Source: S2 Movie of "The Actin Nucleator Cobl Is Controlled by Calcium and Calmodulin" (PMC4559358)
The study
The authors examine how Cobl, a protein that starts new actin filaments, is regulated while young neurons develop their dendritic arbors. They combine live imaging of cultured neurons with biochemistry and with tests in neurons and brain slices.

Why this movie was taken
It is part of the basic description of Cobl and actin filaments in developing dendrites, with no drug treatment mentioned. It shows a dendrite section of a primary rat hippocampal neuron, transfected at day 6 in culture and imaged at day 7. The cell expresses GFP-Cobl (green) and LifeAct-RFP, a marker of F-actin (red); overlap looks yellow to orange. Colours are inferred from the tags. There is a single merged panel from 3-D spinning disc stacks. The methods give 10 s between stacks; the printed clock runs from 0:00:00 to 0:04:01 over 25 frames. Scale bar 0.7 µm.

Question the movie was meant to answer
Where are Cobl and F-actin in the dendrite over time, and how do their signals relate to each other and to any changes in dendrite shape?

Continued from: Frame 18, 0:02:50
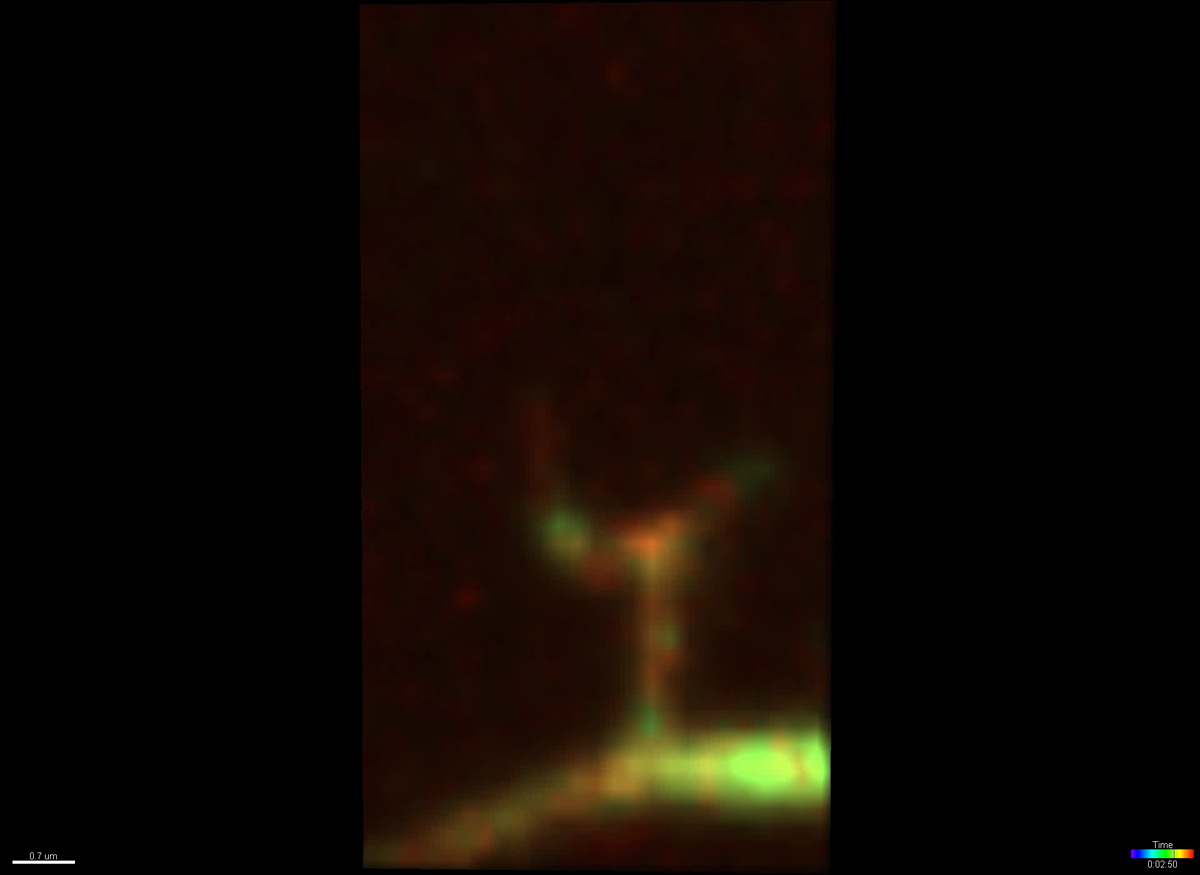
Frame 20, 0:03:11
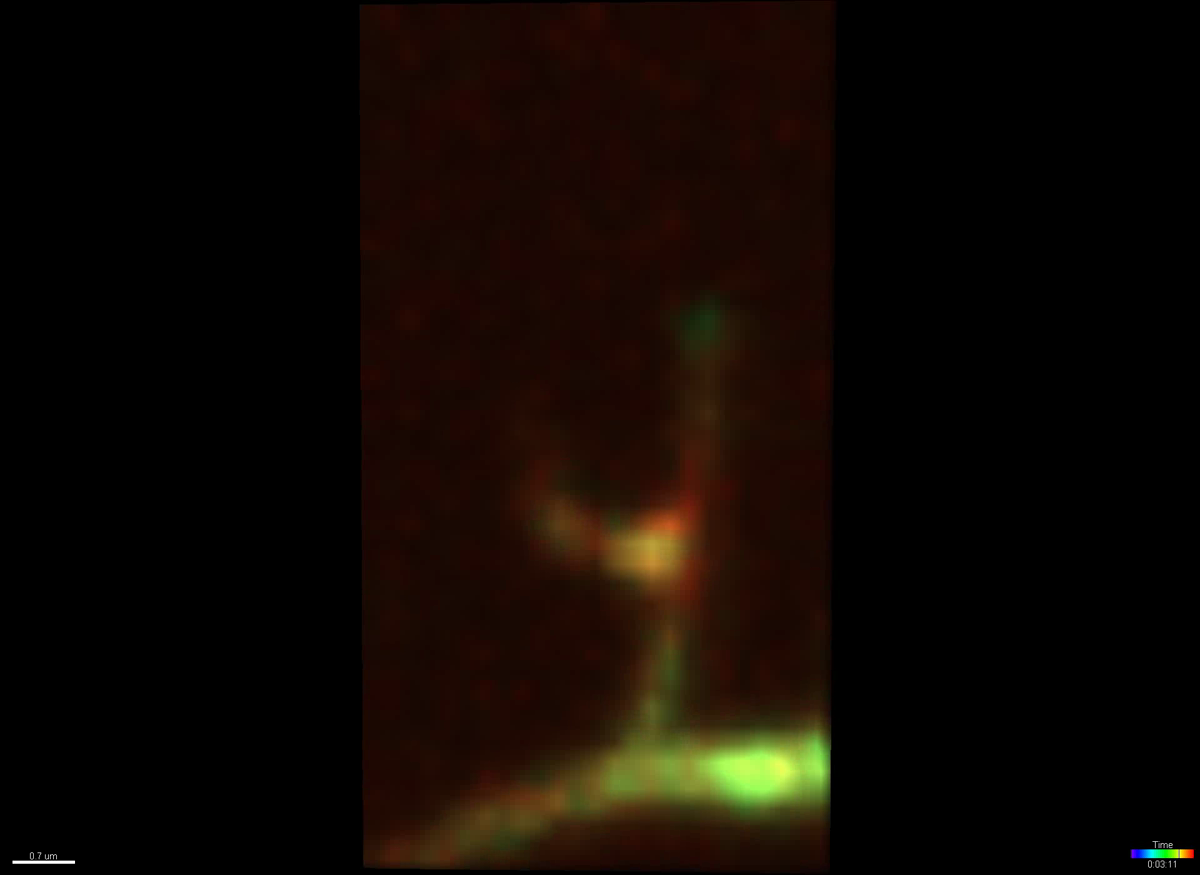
The second arm grows past its earlier stalling length and swings in line with the stalk, making it the protrusion's longest arm. It extends from just over 1.6 µm to about 2.5 µm by 3:00 and 2.9 µm by 3:11, roughly 5 and then 2 µm per minute, although the swing could alter its apparent length. Cobl stays at the leading end throughout, while F-actin is strongest near the elbow and thin toward the tip. This fits nucleation supporting growth, but Cobl could also be carried on the tip. The F-actin offset from Cobl at 3:00 probably reflects the arm sweeping between channel exposures.

The elbow gains Cobl by about 40% at 3:00, after F-actin had already risen there by 2:50. Both are at their highest of this second outgrowth at 3:11, with F-actin strongest at the outer corner, where the arm emerges. In the first outgrowth elbow Cobl led F-actin, so the order is not fixed, and filaments may recruit or retain Cobl as well as be made by it. Cobl also rises in the lower stalk while F-actin there weakens, which could mean resupply from the shaft. Meanwhile the older arm's F-actin-rich tip fades again and its Cobl patch weakens by 3:11. It may be retracting, perhaps losing a competition for actin, or leaving focus.

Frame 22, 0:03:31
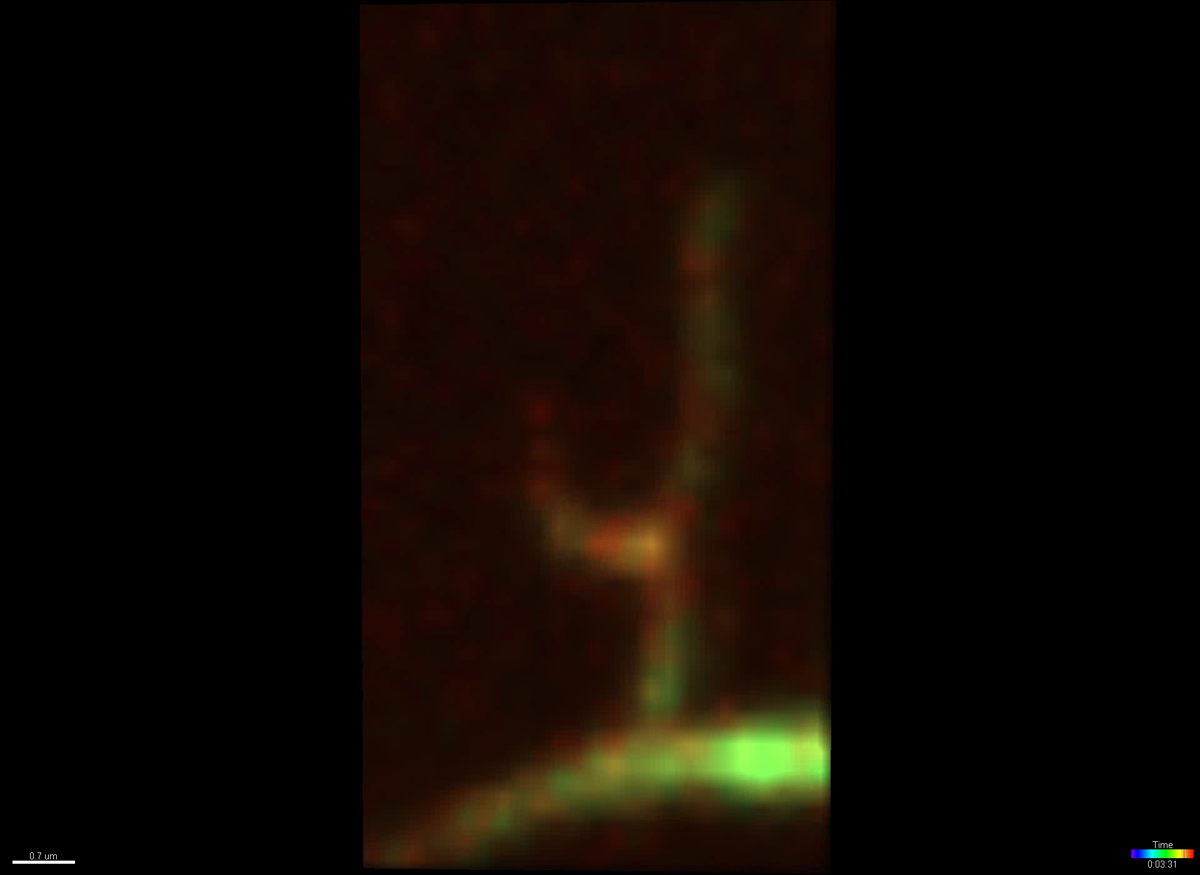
The second arm keeps elongating, on average slightly faster than in the previous interval. It grows from about 2.9 to 3.7 µm by 3:21 and 4.3 µm by 3:31, roughly 5 and then 3 µm per minute, although tilting in depth could alter its apparent length. A dim Cobl signal still reaches the tip, but the compact cap seen at 3:11 has become diffuse, so fast extension does not require strong tip enrichment.

By 3:31 the arm contains Cobl-rich stretches near its base, midway and at its end, separated by F-actin-richer ones. Cobl may now seed filaments at several sites, or ride or diffuse outward along them. The elbow loses Cobl first, leaving it relatively F-actin-rich at 3:21, before its F-actin falls too. As the elbow drains the arm gains both signals, so some of its material may move outward into the arm. Cobl concentrates at the neck and then spreads up the lower stalk, consistent with resupply from the shaft.

The older arm's F-actin tip becomes visible again, so it has not collapsed, but its distal F-actin remains roughly a third below its level in the first minute. Net loss, through turnover or competition with the growing arm, therefore remains possible.

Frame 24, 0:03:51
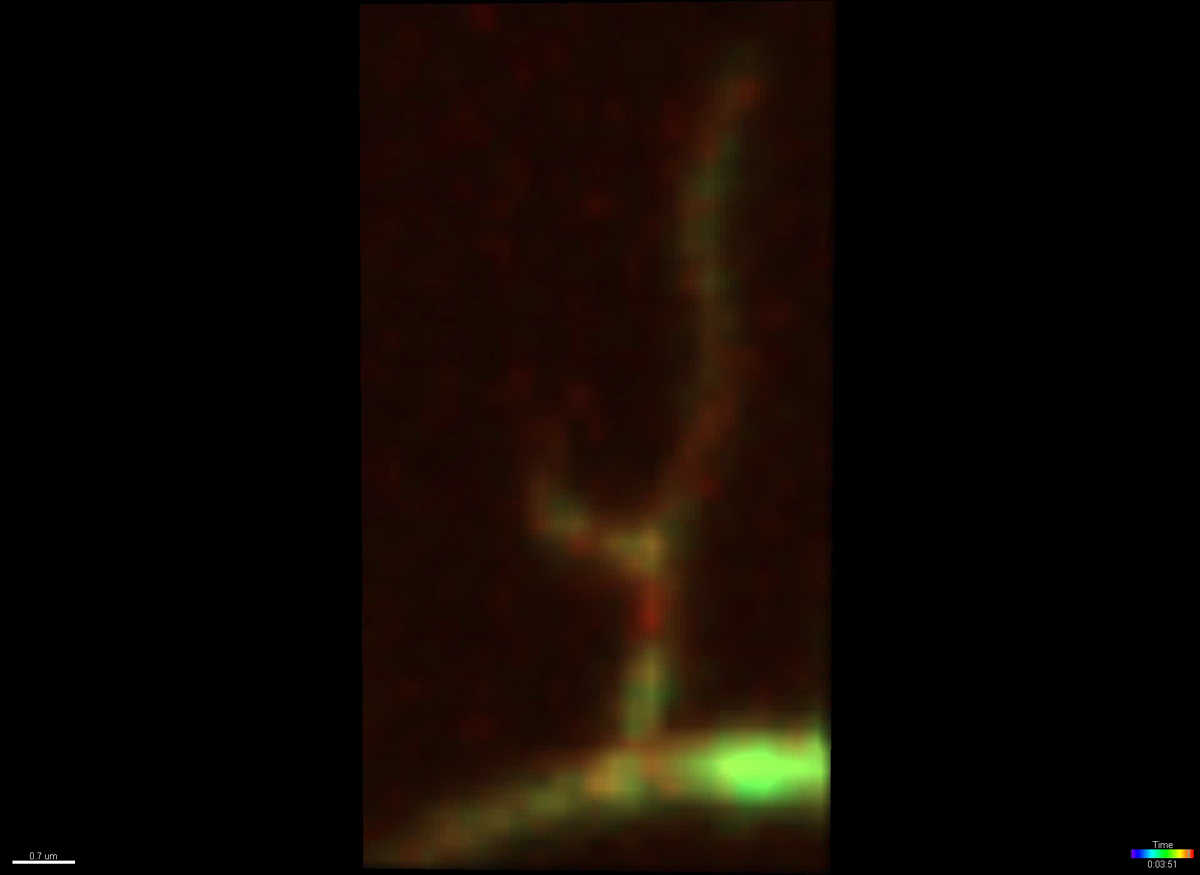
The second arm keeps elongating, but its advance slows. It grows from about 4.3 to 5.3 µm by 3:41, close to 6 µm per minute, and to 5.7 or 5.8 µm by 3:51, about 3 µm per minute. Faster and slower steps have alternated since 2:50, so growth is sustained but uneven. Cobl gathers into a compact cap at the tip at 3:41, with only weak F-actin there. By 3:51 the cap is gone, an F-actin spot lies just behind the faint tip, and Cobl spreads through the distal arm. Filaments may have built up where Cobl had been, but the tip moved about 0.5 µm meanwhile, so these may be different sites. As growth continues with and without the cap, tip Cobl seems intermittent and not continuously required.

Nearer the shaft, Cobl stays in the lower stalk while F-actin becomes prominent just below the elbow. The shaft under the junction is poorer in Cobl than in the first minutes while the protrusion holds more, which fits Cobl being drawn from shaft into protrusion. The elbow itself dims in F-actin, possibly through turnover. The older arm's F-actin tip dims slightly again while some Cobl remains before its last bend. Its tip F-actin keeps flickering around a reduced level, so full retraction remains unproven.

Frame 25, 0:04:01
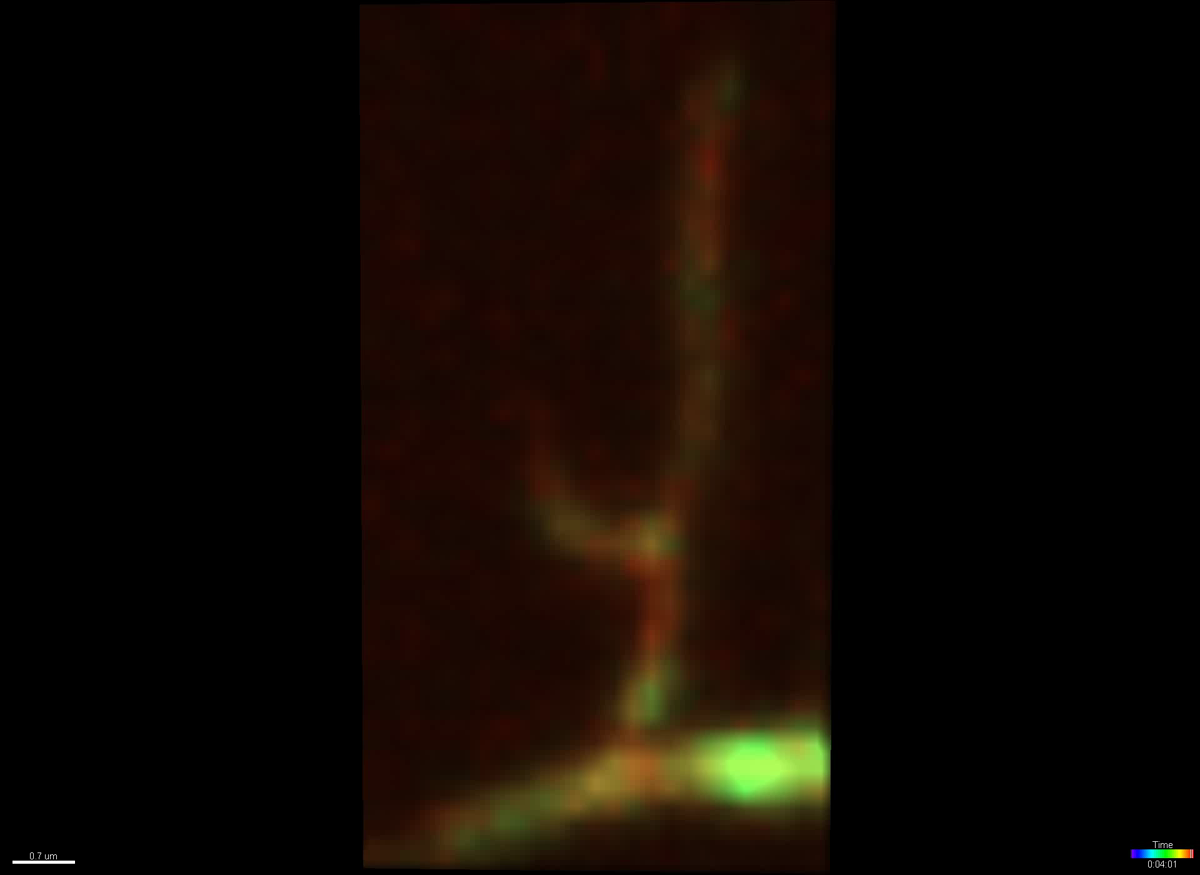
The second arm pauses, ending its sustained growth. Its length holds at about 5.5 to 5.8 µm while it straightens, and the apparent slight shortening could be tilt. Cobl is again visible at the faint tip, so tip Cobl does not ensure advance. F-actin keeps accumulating during the pause, rising by more than half through the distal arm, where Cobl had spread 10 s earlier, while Cobl is now clearer further back. This fits filament build-up after Cobl arrival, but the F-actin spot behind the tip may also have moved rearward as the arm swung.

The older arm's Cobl patch weakens slightly and its F-actin tip reappears, so it persists. It still holds roughly 40% less distal F-actin than in the first minute and ends 0.2 to 0.3 µm shorter. Cobl remains in the lower stalk, while the junction becomes relatively richer in F-actin.

Over four minutes, Cobl repeatedly revisits the neck, elbow and older arm's bend. Both outgrowths start from the Cobl-enriched elbow. The Cobl-rich shaft sends out no protrusion within full view, but a process at the field's edge that may have come from it lasted from about 0:50 to 1:50. Cobl therefore appears to support local initiation, but its abundance alone does not determine growth. Whether this arm stabilises lies beyond the movie.

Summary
A young dendrite explores by pushing actin-filled protrusions from its shaft. Cobl is known to nucleate filaments that could drive this. At 0:00 a bent protrusion, about 5 µm long, already stands beside a persistently Cobl-rich shaft zone. During the first minute Cobl redistributes along the protrusion and builds up with F-actin at the elbow. Elbow Cobl peaks at 1:00 and F-actin at 1:10, at about 2.5 times its starting level, and a second arm appears there by 1:10 to 1:20. It reaches about 1.7 µm at 1:30, then shrinks to a stub by 2:00. The stub regains F-actin at 2:10, and the arm regrows from 2:40, reaching roughly 5.8 µm by 3:51 in uneven steps of about 2 to 6 µm per minute, before pausing at 4:01. The older arm persists but from 1:30 mostly holds a third to a half less distal F-actin, ending slightly shorter. The protrusion thus becomes forked, probably through repeated local actin assembly at the elbow, although nucleation itself is not visible and depth tilt could affect lengths.

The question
The movie answers partly. Cobl and F-actin share the shaft and the whole protrusion, but their local proportions change within 10 to 20 s. The older arm's tip is F-actin-rich with faint Cobl (0:30, 1:20), while Cobl leads the second arm with little F-actin at its end (1:20, 3:11, 3:41), partly because weak F-actin is harder to detect. Cobl reaches the elbow's outer corner before both outgrowths (1:00, 2:30). Total elbow Cobl peaks before F-actin in the first, but in the second F-actin rises first (2:50) and Cobl follows (3:00), so the order is not fixed. The collapsing first arm had less F-actin per Cobl than the surviving one. Cobl at a tip does not guarantee growth: the arm shrinks with it (1:50) and pauses with it (4:01). One protrusion, a merged panel and no Cobl removal cannot establish cause.

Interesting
1. The elbow launches both outgrowths, while the Cobl-richer shaft launches none in full view, although a process at the field's edge (0:50 to 1:50) may have come from it. In two companion recordings protrusions do arise from Cobl-rich shaft spots, so the shaft is not incompetent. A local factor might license Cobl; syndapin I, which couples to Cobl, clusters at curved membrane at protrusion bases (PMC8282341). The repeated site is fairly certain, but its cause is a guess. Syndapin, membrane and calcium reporters, with local uncaging and Cobl knockdown, could test it.

2. Cobl returns to the neck and the older arm's last bend after fading (1:30 to 1:40, 2:10, 2:50). These may be docking sites with transient binding. Confidence is moderate, because focus could mimic recurrence. Photobleaching or single-molecule tracking with a volume marker would separate binding from diffusion and thickness.

3. The second arm collapses to a stub and regrows from the same place, with more F-actin behind its tip. Residual filaments or retained Cobl may prime a restart. The restart is fairly certain, but the priming is speculative. Faster imaging of many arms could ask whether stubs retaining Cobl or F-actin regrow more often, and acute local Cobl inactivation could test whether they need it.

